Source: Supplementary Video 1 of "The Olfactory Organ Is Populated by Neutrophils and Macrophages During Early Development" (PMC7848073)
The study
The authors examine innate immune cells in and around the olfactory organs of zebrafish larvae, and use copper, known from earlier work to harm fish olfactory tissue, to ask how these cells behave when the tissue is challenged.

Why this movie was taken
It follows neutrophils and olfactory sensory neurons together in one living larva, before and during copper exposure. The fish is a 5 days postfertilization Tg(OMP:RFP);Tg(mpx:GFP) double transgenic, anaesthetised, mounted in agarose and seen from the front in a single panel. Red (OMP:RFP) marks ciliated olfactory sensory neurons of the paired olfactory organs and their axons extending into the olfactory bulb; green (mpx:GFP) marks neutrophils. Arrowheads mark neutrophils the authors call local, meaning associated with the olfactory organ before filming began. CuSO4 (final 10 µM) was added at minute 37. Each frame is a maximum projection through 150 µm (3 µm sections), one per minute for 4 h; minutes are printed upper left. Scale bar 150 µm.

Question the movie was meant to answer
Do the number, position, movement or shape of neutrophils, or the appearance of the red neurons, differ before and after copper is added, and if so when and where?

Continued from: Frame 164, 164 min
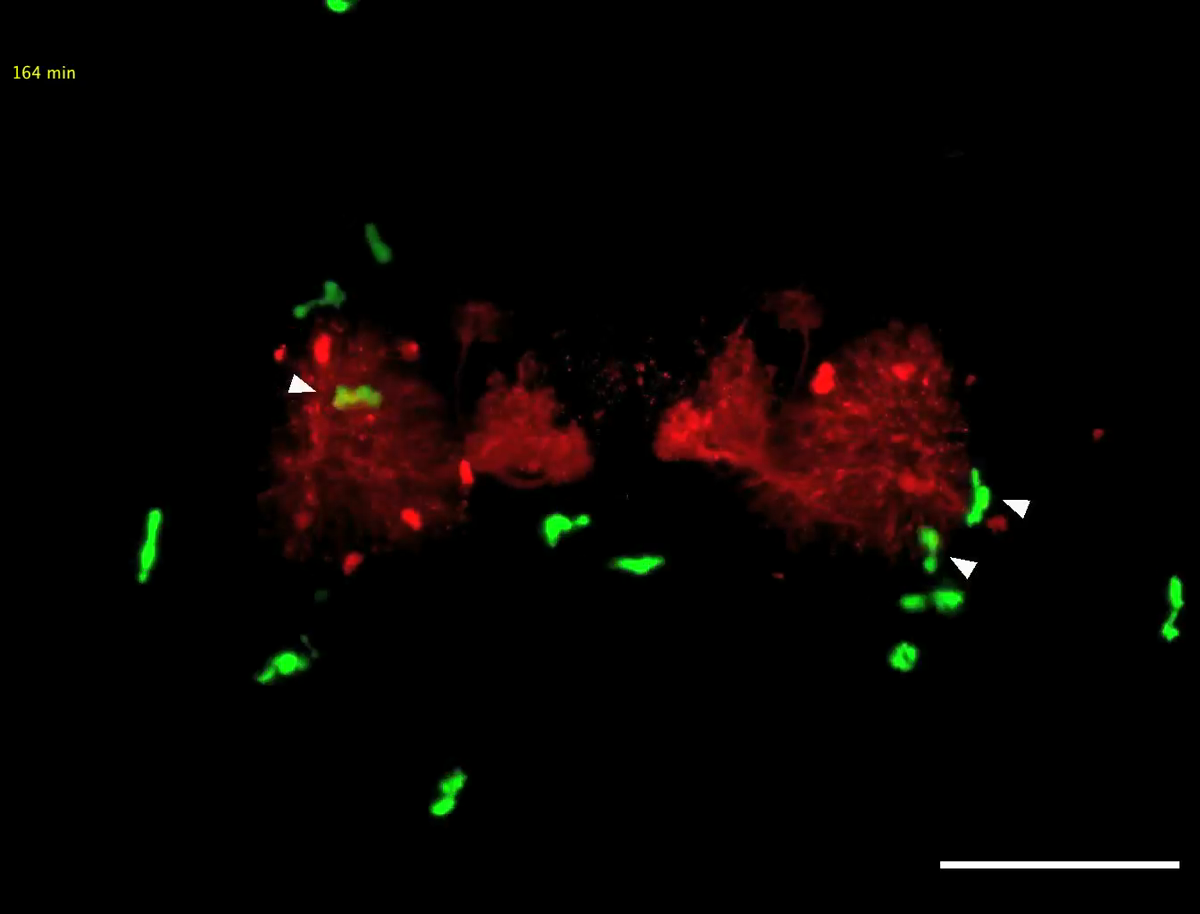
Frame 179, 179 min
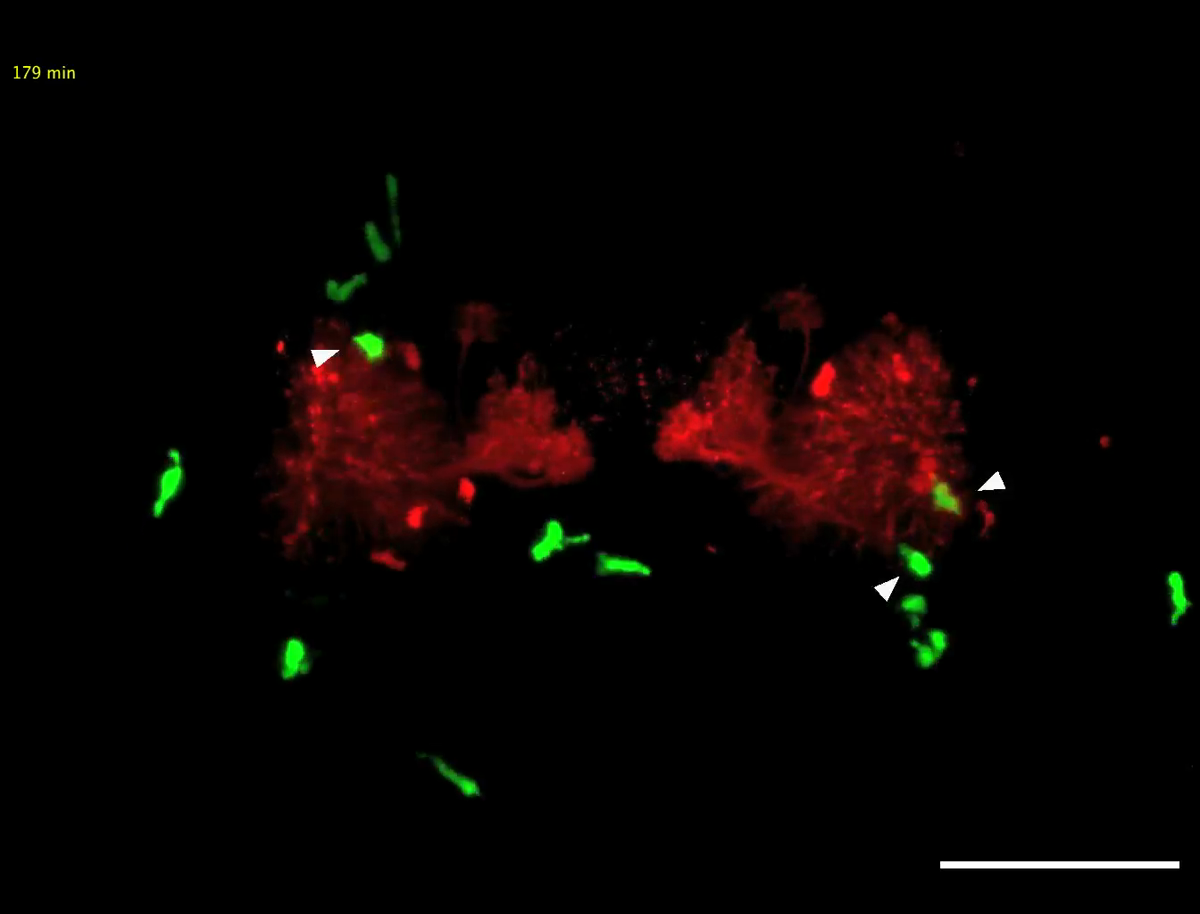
By 142 min after copper, the two arrowheaded neutrophils at the opposite organ are alternating between its ventrolateral epithelium and the tissue just below, so attraction holds them locally without fixing them in place. The persistent local cell climbs about 20 µm onto the rosette's edge by 167 min, then backs out ventrally to meet the newly arrowheaded cell, which has slid down from the lateral margin. They touch at 171–174 min and separate by 177 min. If they kept their relative order, the newly arrowheaded cell then climbs about 35 µm onto the lateral rosette, overlapping RFP; it may be entering the epithelium, though depth is unresolved. In the cluster below, one body slips laterally and fades by 174 min, so this is still exchange rather than net influx.

The first organ's local cell rests over the neurons, then stretches from about 174 min and moves about 30 µm to the dorsal margin, where a third neutrophil has joined the two just beyond. The midline pair mainly changes shape. Neuronal RFP is about 20% below its starting level in the first organ and about 10% below in the opposite one, with cell-sized rounded bodies standing out against it.

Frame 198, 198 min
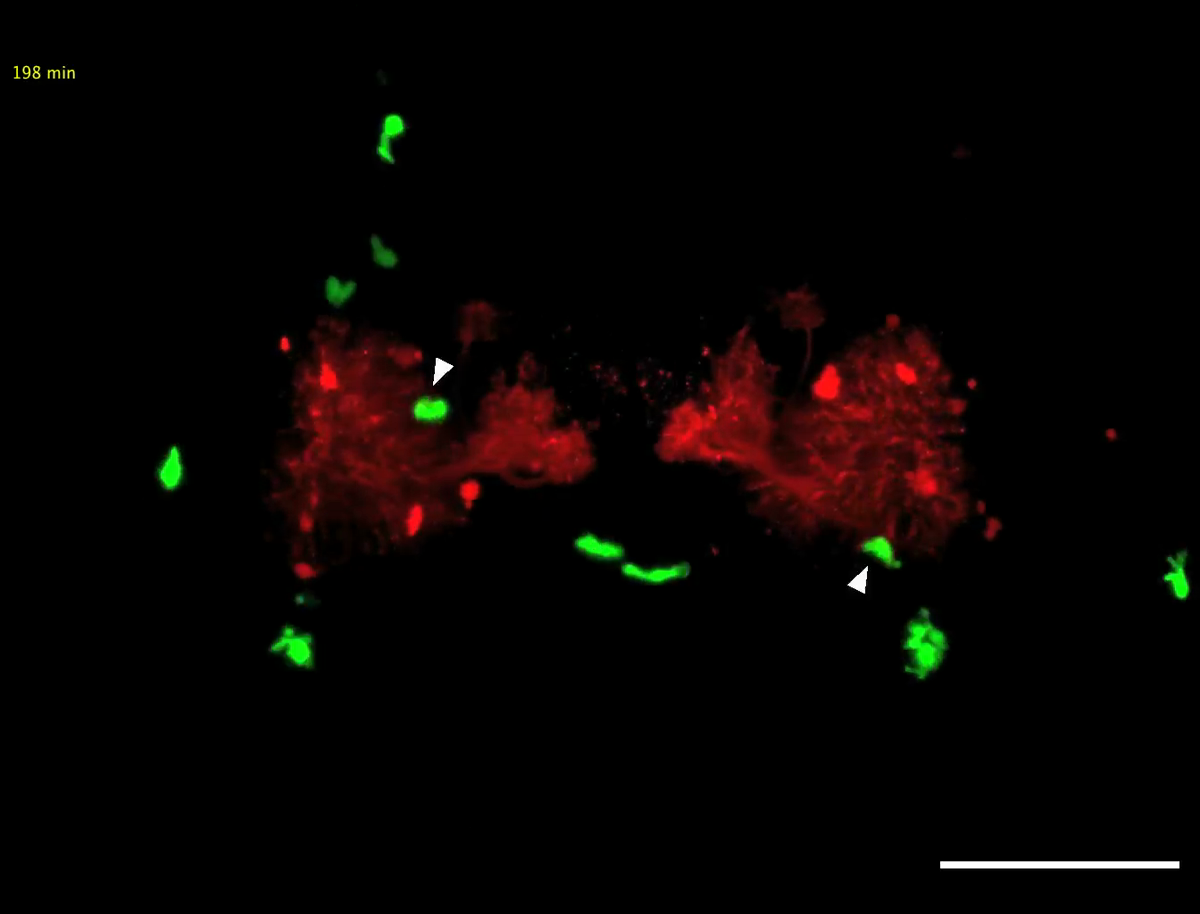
By 161 min after copper, neutrophils are making their deepest incursions over the opposite organ's neurons, but they do not stay. One arrowheaded cell climbs about 45 µm along the lateral rosette by 185 min. The other leaves the ventral border after 182 min. From 187 min only one arrowheaded cell is visible, and by 189–191 min it lies well inside the rosette's outline; if it is the ventral cell, it advanced about 55 µm, then backed out to the ventral edge by 198 min. The missing cell may have sunk deeper or left. This looks like searching in and near the epithelium, though depth remains unresolved.

Below, separate bodies merge by 189 min into a compact, lobed clump that persists, suggesting mutual attraction or a shared focus outside the neurons.

The first organ's local cell crosses about 50 µm ventromedially after 189 min and rounds up near the axon exit, while a new neutrophil descends from dorsally at about 11 µm/min. The midline pair meets, and one reaches the first bulb's edge before withdrawing. An RFP body travels about 50 µm along the first organ's ventral margin without neutrophil overlap. The first rosette is about a quarter dimmer than at the start and its radial streaks are blurring, though its axon bundle persists.

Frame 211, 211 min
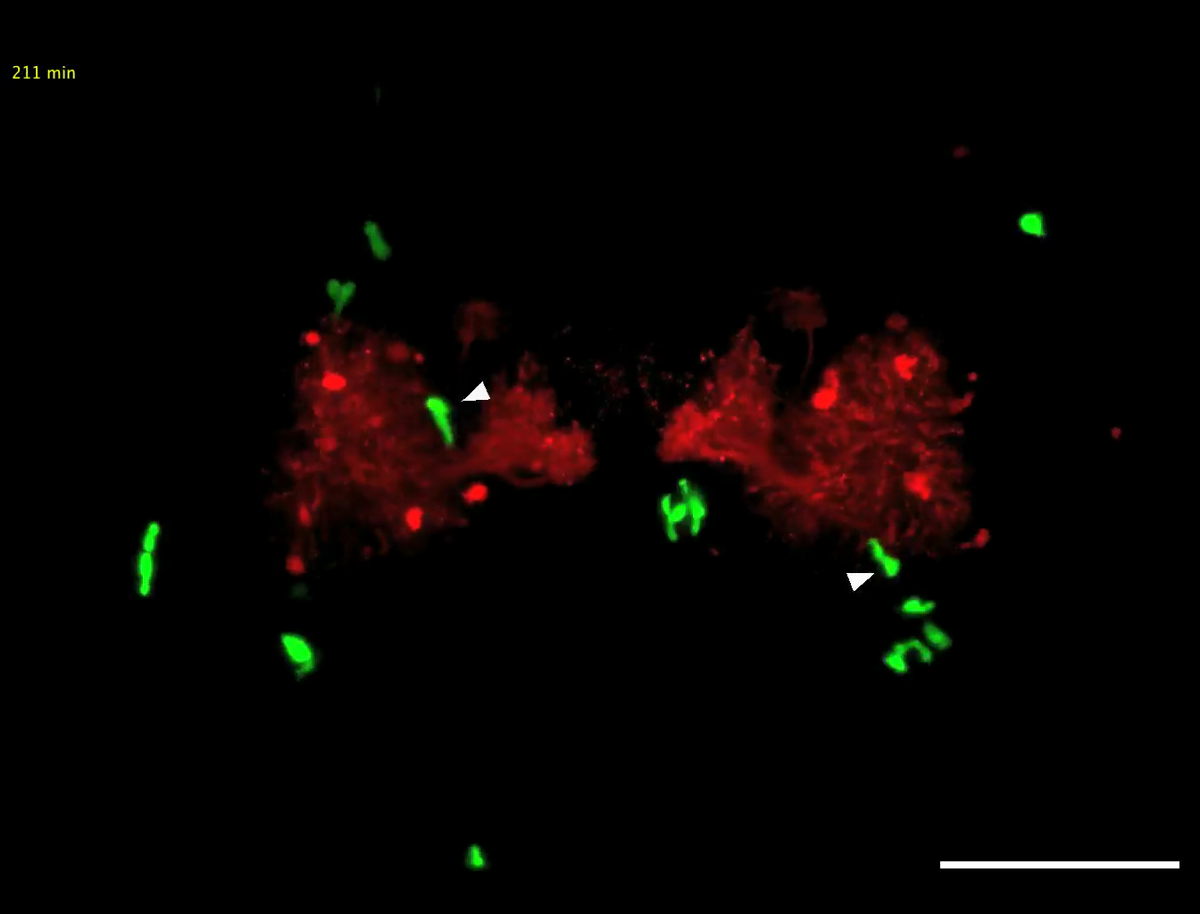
Nearly three hours after copper, neutrophils at the opposite organ are sampling its ventral border while their grouping below comes apart, so crowding there is reversible. The arrowheaded cell reaches onto the epithelium at 200 min, backs slightly ventrally, then keeps a thin process pointed at the margin. Below it, the lobed clump loosens from 200 min into at least three bodies by 211 min; its persistence, noted at 198 min, was therefore brief, arguing against a stable swarm.

The midline pair parts, then rejoins by 205 min and climbs together about 30 µm to the opposite bulb's ventral edge, possibly coordinated by mutual signals or a shared path.

The first organ's local cell alternately stretches and rounds near the axon exit. The dorsal newcomer turns back and leaves by about 209 min, while other neutrophils appear and depart peripherally: turnover rather than clear net recruitment. RFP bodies shift slightly. The first organ's dendrite spokes are now hard to make out, and its neurons are more than a quarter dimmer than at the start, so the tissue looks changed even as neutrophils thin out.

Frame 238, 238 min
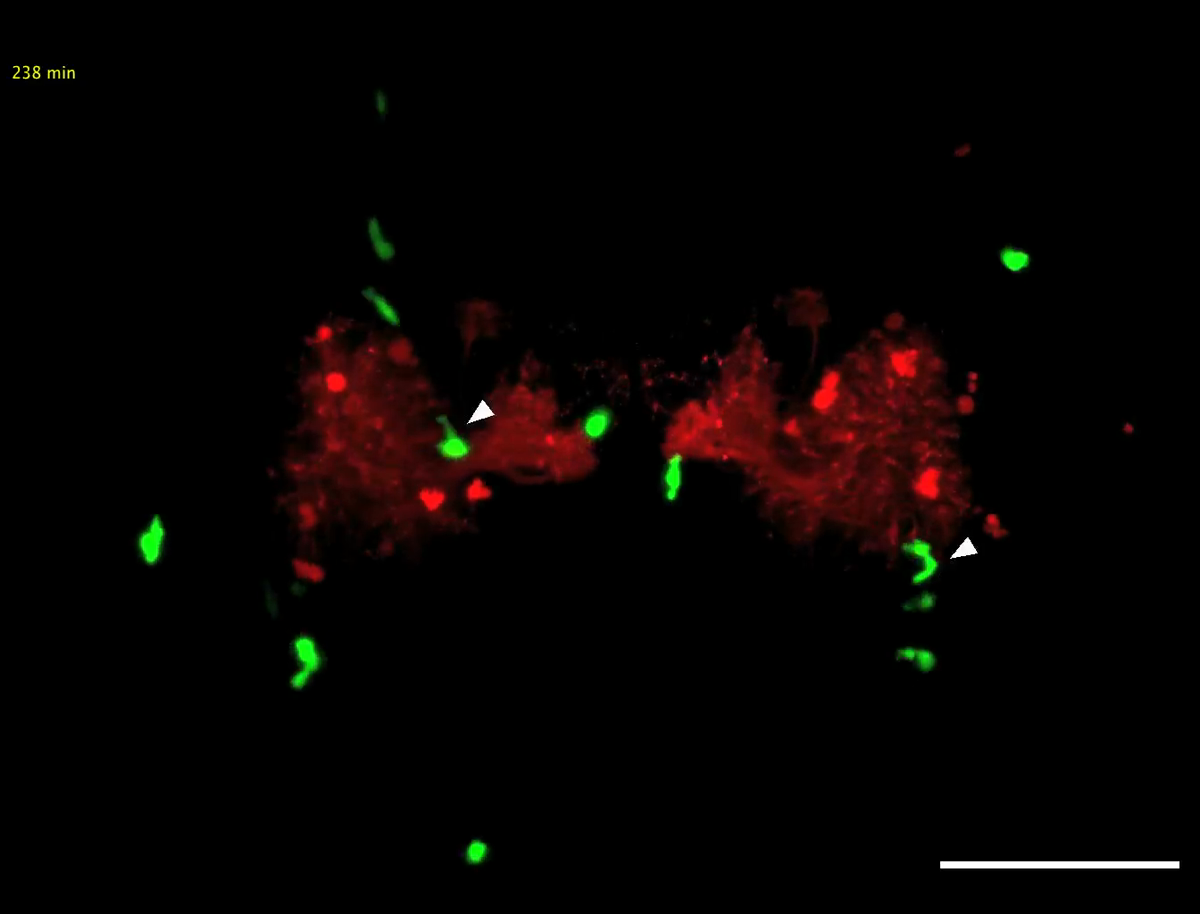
By 201 min after copper, the arrowheaded neutrophil at the opposite organ is still searching in and out of its ventrolateral border. It slides laterally, dims over the RFP neurons at 220 min, probably deepening, and brightens at the lateral edge by 225 min. It then backs out ventrally by 229 min before curling against the margin again. The grouping below thins to two bodies, one dim, so local attraction holds individual cells without building a swarm.

The midline pair splits. One climbs over the opposite axon terminals, reaches toward the midline and draws back by 225 min, then crosses at roughly 10 µm/min and rounds up at the first bulb's medial tip; the other stays below. This looks like probing, then transit.

The first organ's local cell stays near the axon exit, ending rounded with a thin dorsal process, while a dorsal-margin neighbour creeps about 25 µm medially. Visible neutrophils are back near 13, the pre-copper number. The neurons are not back to theirs: RFP is about a third dimmer in the first organ and a quarter dimmer in the opposite one, with enlarged rounded bodies at both. Copper's effect here, if any, is therefore slow tissue change with local repositioning of neutrophils rather than lasting mass recruitment.

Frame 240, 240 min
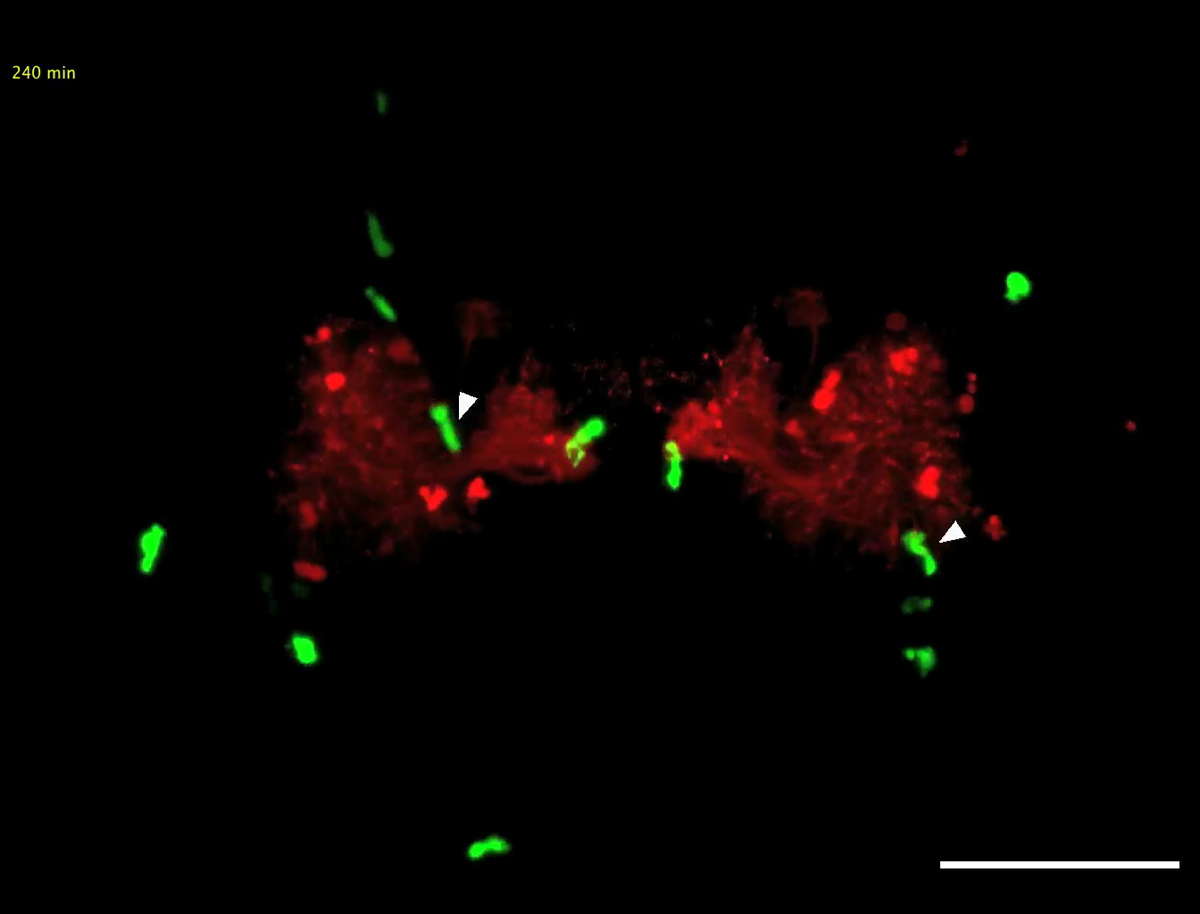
At the end of the movie, 203 min after copper, neutrophils are still probing the smell pathway without massing on it. The first organ's local cell shows how they crawl: its thin dorsal process acted as a leading front, and by 239 min the body had flowed into it, advancing roughly 12 µm dorsally beside the axon exit. The rounded neutrophil at the first bulb's medial tip stays put until 239 min, then by 240 min spreads a forked end about 20 µm over the axon terminals. Its former partner reaches a few micrometres onto the opposite bulb. Similar bulb contacts were brief.

The opposite arrowheaded cell uncurls and shifts only slightly toward the epithelium, while the two bodies below it hold position. A dorsolateral neutrophil descends about 18 µm beyond that organ's edge.

Neutrophil number is back at its starting level, but the RFP neurons are not: both rosettes are dimmer, their radial dendrite pattern is degraded and rounded bodies are enlarged. RFP also cannot report ciliary or functional loss. Without an untreated larva, neither the neuronal change nor the local repositioning can be assigned to copper.

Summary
Neutrophils patrol tissue around the smell pathway, whose ciliated sensory neurons are exposed to water and send axons into the olfactory bulbs. Before copper (1–36 min), they already probed organ margins, formed and left small groups, crossed the midline and ran at up to about 19 µm/min. For about 45 min after addition at 37 min, behaviour remained similar and fewer cells were visible. The first organ's local cell crossed onto its rosette at 91–97 min and largely stayed over it until about 190 min, then kept to its medial edge. At the opposite organ, a directed approach at 97–102 min preceded a ventrolateral grouping of about five cells from 108 to 164 min. Those cells exchanged places, briefly overlapped the neurons, and thinned to about three by 240 min.

The neurons changed slowly. RFP in both rosettes held steady until about 100–120 min, then fell to about two-thirds (first organ) and three-quarters (opposite) of its starting level. The radial dendrite pattern coarsened from about 95–125 min, and rounded RFP bodies enlarged, first at the first organ from about 115–130 min and later at both. Axon terminals dimmed from the start, as bleaching would; the delayed epithelial change is not readily explained that way, although a few micrometres of drift after 90 min may contribute.

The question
Partly. Visible neutrophils number about 13 before copper, 11 at 61–80 min, 15–17 at 97–145 min and 13 by 216–240 min; cells moving in depth make these approximate. Position differs most. Within 60 µm of the opposite organ, two to four cells before copper become five or six at 97–165 min, while the first organ falls from six or seven to about four, so the total near the organs hardly changes. Movement differs little: sustained runs reached 19 µm/min before copper and 25 after, with similar medians. Shape shows no consistent shift. Neurons are dimmer and coarser from about 95–125 min onward. One larva without an untreated control cannot assign these changes to copper, though the companion movie of a copper-treated larva with labelled macrophages also shows the radial pattern breaking up, within about 25 min of addition.

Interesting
First, rounded RFP bodies enlarge and travel without neutrophil overlap. They could be dying neurons or debris inside macrophages. In that companion movie, macrophages round up and swell at the same organ margins, which favours the second idea. A macrophage reporter in OMP:RFP fish plus a cell-death dye, with and without copper, would test this.

Second, neutrophils repeatedly cross between the bulbs and pause over axon terminals, before and after copper. A shared midline route could let the two organs exchange cells. Crossing is clear; contact with axons is not. In a companion larva with labelled vessels, a vein curves along the medial side of the organ and neutrophils lie beside it, so vessels may guide some of these paths. Vessel label, depth-resolved imaging and single-cell photoconversion in one fish would show the route.

Third, the post-copper grouping is one-sided and reversible. In adult zebrafish, 4 h in the same copper concentration does raise neutrophil numbers in the olfactory organ [PMC9186071], so a weaker or slower response here is plausible, but chance is too. Leukotriene B4 drives neutrophil clustering at zebrafish wounds [PMC7372224]; many treated and control larvae, scored for sidedness, with its receptor blocked, would separate these.

